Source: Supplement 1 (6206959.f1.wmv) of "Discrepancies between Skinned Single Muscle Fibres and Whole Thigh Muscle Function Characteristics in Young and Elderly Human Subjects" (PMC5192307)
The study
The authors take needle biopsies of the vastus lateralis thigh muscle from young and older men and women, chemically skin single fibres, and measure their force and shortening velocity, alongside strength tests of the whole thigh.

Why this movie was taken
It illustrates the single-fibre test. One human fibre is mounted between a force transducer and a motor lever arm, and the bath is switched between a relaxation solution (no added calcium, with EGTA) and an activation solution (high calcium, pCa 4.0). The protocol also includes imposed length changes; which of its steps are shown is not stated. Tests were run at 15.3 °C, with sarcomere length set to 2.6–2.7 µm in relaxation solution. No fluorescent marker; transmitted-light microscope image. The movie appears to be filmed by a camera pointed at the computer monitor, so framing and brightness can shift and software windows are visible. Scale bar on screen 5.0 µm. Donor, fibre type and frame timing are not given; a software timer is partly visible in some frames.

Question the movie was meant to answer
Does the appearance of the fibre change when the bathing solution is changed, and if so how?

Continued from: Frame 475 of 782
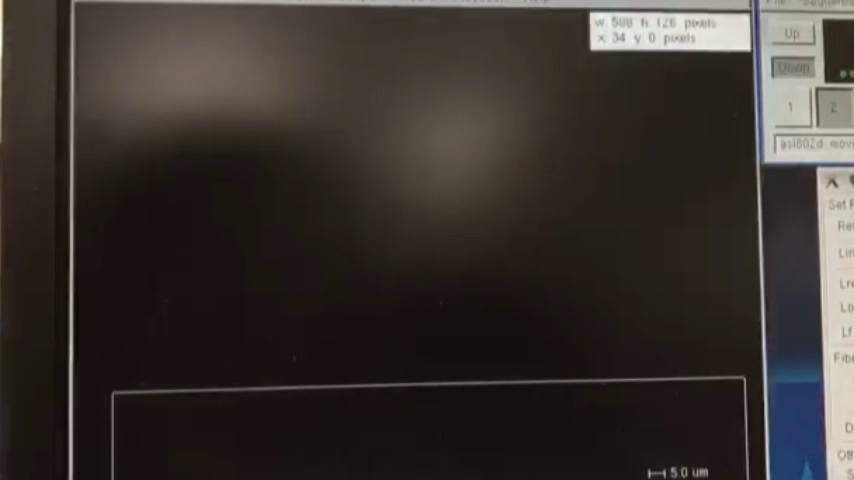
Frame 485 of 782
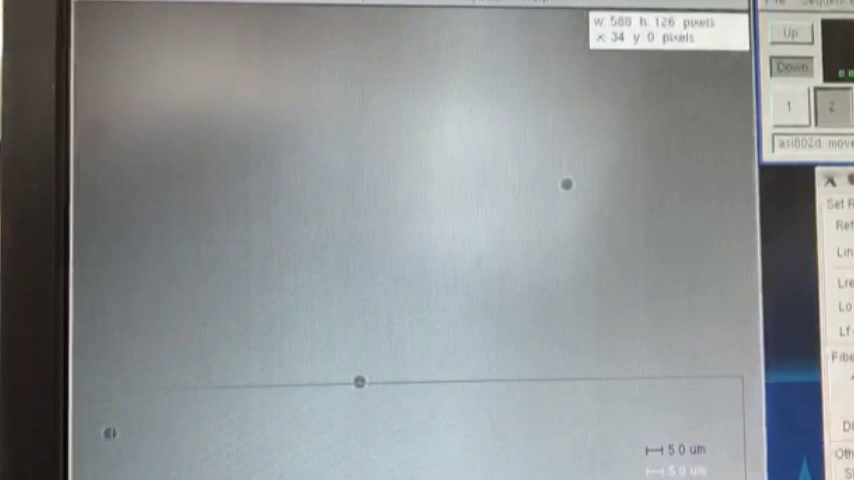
The fibre is probably still being moved or lowered into its next bath, and whether it is contracting or relaxing remains unreadable. Transmitted light returns within a few frames, and a broad bright flare then swells and fades, but no fibre edge or striation appears. The flare is more likely light bent by a liquid surface or chamber edge than anything the cell is doing. The controls still show "Down", and the three spots return in their old places, as expected for dirt on the optics.

If the fibre has already met relaxation solution, EGTA should reach its outer myofibrils first. Calcium leaves troponin C quickly once free calcium falls, so EGTA diffusion and cross-bridge detachment, slowed by the cool bath, would probably set the pace. For a time, a relaxing surface could then surround a still-contracting core. Nothing here shows this, and the last readable state remains the shortened, partly disordered fibre seen just before it left the pC… bath.

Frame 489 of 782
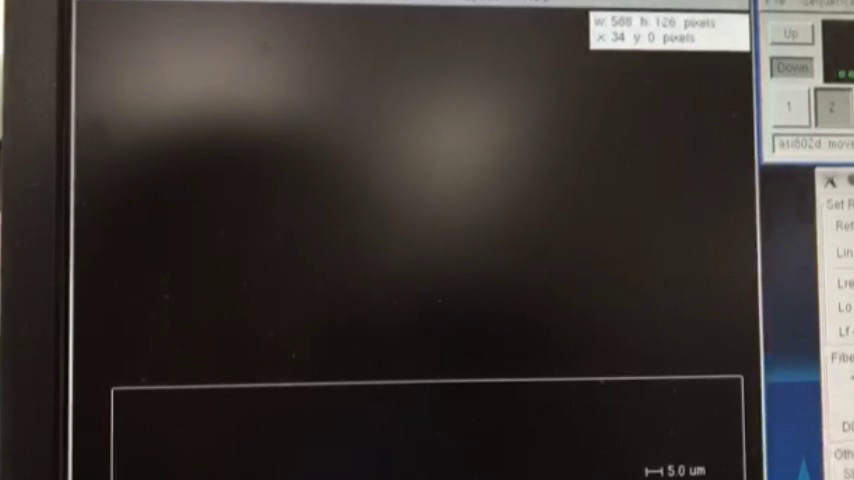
The fibre is probably still in transit, and whether its cross-bridges are pulling or detaching remains unreadable. Transmitted light is lost again within two frames and stays lost, taking the three spots in the optics with it, while the software window keeps its brightness and still shows "Down" and position 2. Another chamber wall or plate edge has probably crossed the light path.

Two soft glows hold their shape and place through the blackout, so they are probably reflections on the monitor; part of the flare I ascribed to a liquid surface or chamber edge at frame 485 may have been the same thing.

Out of a full bath, the cell would have only its retained film to supply ATP. So brief a gap probably doesn't drain it, especially in the cold. If it did, cross-bridges would lock in rigor, and EGTA alone could not release them until fresh ATP diffused in.

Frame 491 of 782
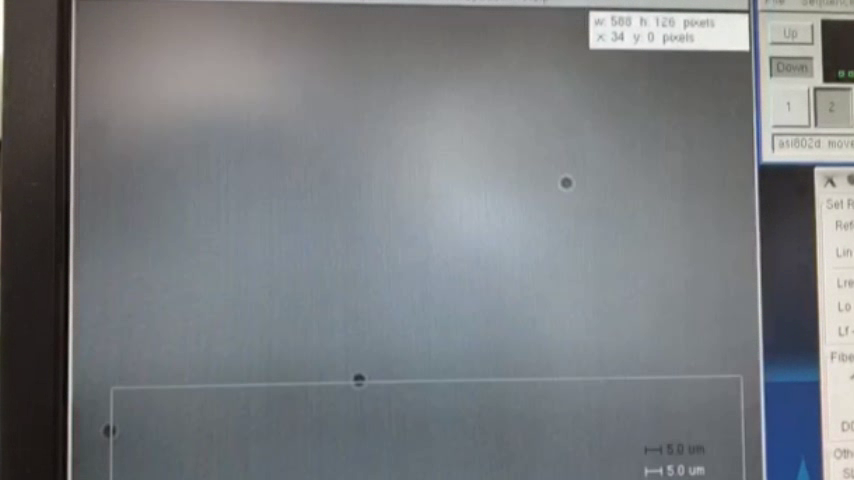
The fibre is probably still out of focus on its way into the next bath, so whether its cross-bridges are still pulling can't be read. Transmitted light returns across the whole field within two frames, but no fibre edge, round body or fold comes back with it. The faint fine streaks are not sarcomeres: they cross the field without any cell outline, so they probably come from filming the monitor. The three spots in the optics reappear in their old places, confirming that only the light path has cleared.

In the first exchange, the fibre's blurred shadow followed a similar return of light, so refocusing may be near, although another wall could still cross. If the fibre is meeting relaxation solution, EGTA has probably had too little time to lower calcium through its core, and many cross-bridges may still be cycling. The first sharp view may therefore catch sarcomeres still short, before any re-lengthening.

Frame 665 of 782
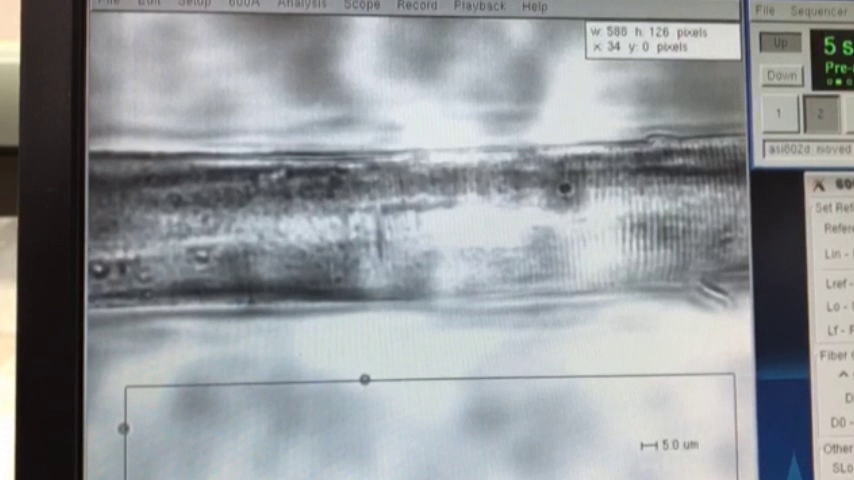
The fibre came back into view still short, and over the next 5 s in this bath it has relaxed unevenly and re-lengthened much of the way. The controls show "Up", position 2 and a cropped "Pre-a…", with the timer running from 0 to 5 s. If that means pre-activation, calcium is low and its buffering weaker than in relaxation solution, as in other skinned-fibre protocols [PMC11832184].

At first the cell carried dark crosswise bands and few orderly striations away from the fold, and the stretch between bodies and fold was about as short as when it left the pC… bath. During the first 3 s the half nearer the fold lengthened by about 15%, with stripes beside the fold opening to about 2.3 µm by the bar, while the other half kept its length and slid away from the fold. Then that other half lengthened too, by about 8%, and the whole segment swung back toward the fold end by more than 20 µm. The dark bands faded meanwhile. Between held ends, the likeliest reading is that the part relaxing first was stretched by parts still contracting, until those let go as well. Cardiac myofibrils relax in a comparable way, starting with a sudden "give" of a few weak sarcomeres [PMC7932984].

In the latest frames the fibre is still sliding toward the fold, at about 10 µm per second, although its segment length has become nearly steady. Striations run crisply across many myofibrils near the fold, at about 2.2 µm, but stay granular elsewhere though nearby bodies are fairly sharp.

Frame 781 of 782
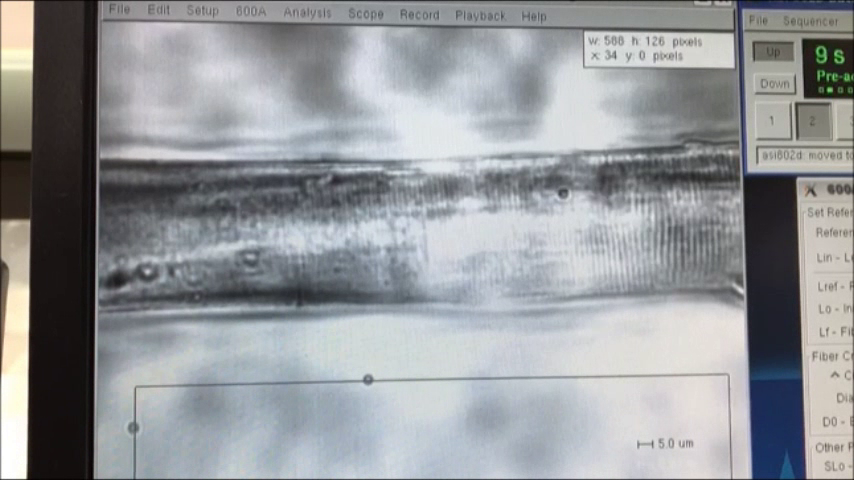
The fibre has finished sliding along its axis while keeping nearly the same segment length, so its visible sarcomeres neither shortened nor re-lengthened much overall. Between 5 and 8 s on the timer, the bodies and the fold moved together about 11–13 µm toward the fold end relative to the measuring box, slowing steadily. The fold is now leaving view and a dark body has entered behind. A body and the fold, about 160 µm apart, kept their separation to within about 2%, near the reading limit. The cell was almost still by 8–9 s.

This is the decelerating tail of the earlier swing, so it probably reflects the last relaxation and recoil, partly outside view, though stage or mount movement cannot be excluded.

Crisp striations near the fold end persist at about 2.1 µm by the bar, slightly wider than at rest. Toward the middle, faint striations are returning at about 1.8 µm, roughly 9% closer than at rest, and the rest of the cell is still granular. Bodies near the far end also lie about 9% closer than before activation. If calcium is low, this is probably lasting disorder and residual shortening, since titin restores little at short lengths. Across the movie, bath changes were followed by shortening and disordered striations, then by incomplete recovery.

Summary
In a skinned fibre the bath sets the calcium. When calcium binds troponin C, tropomyosin moves and myosin can pull on actin; when calcium is taken away, the filaments release.

The on-screen timers tick once per 30 frames, so frames convert to time. From 0 to 0.6 s (frames 1–17) the fibre lay still in position 1, with orderly striations about 2.0 µm apart by the screen bar, probably relaxed. It was out of focus during the first exchange (frames 19–93). Through 4–4.6 s (frames 121–139) it moved sideways and through focus, with striations still orderly and no clear shortening. From about 5 s, some 2 s after the bath timer started, it shortened steadily at about 2% per second: about 9% by 9 s (frame 269), 17–18% by 13.5 s (frame 405) and 20% by 15 s (frame 449), with most striations turning granular. The second exchange ran from 15 to 17 s (frames 451–509). In position 2, labelled "Pre-a…", the fibre re-lengthened: the half near the fold by about 15% in the first 3 s, the other half by about 8% in the next second or so, with large slides along the axis that died away by 25 s. At the end it was still partly short and partly disordered.

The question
Yes, the appearance changes when the bath changes, and it partly changes back. In the bath labelled "pC…" (presumably pCa, value cropped), orderly striations (frames 1, 137) gave way to a shorter segment with closer, then granular or lost striations (frames 269, 405). The straight edges and sharp bodies argue against slack or defocus alone. In the "Pre-a…" bath most of the lost length returned and dark crosswise bands faded, but in frame 781 bodies near one end, and faint central striations, still lie about 9% closer than at rest. Both responses unfold over seconds after the switch. Activation and then uneven relaxation is the best reading, but no force trace is visible.

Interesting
1. The fibre activated unevenly: sarcomeres near the fold end stayed crisp and kept their resting spacing while the striations elsewhere closed by up to about 10% before becoming unreadable. Stronger regions may have pulled against weaker or less activated ones. I am confident of the pattern, not the cause. Sarcomere length could be mapped along the fibre with force recorded.

2. Shortening appeared about 2 s after the bath timer started, and was slow and continuous rather than a step. The fibre went from position 1 straight to the pC… bath, so calcium diffusion against leftover EGTA could explain the delay, and yielding attachments the long creep. Other protocols put a weakly buffered pre-activating bath in between [PMC11832184]. Confidence in the timing is high, in the cause low. Comparing the delay with and without that step, with force and both attachments tracked, would test it.

3. Relaxation was also uneven: the half near the fold lengthened while the other half held its length, and only later did that half let go. This resembles the "give" of weak sarcomeres in relaxing cardiac myofibrils [PMC7932984], over seconds and at the scale of a whole fibre. I am confident of the sequence, less so that residual force caused it. The residual shortening could be leftover calcium, slipped attachments or lasting sarcomere damage. A long return to strong-EGTA solution, re-stretching to the original length and tracking both attachments would separate these.

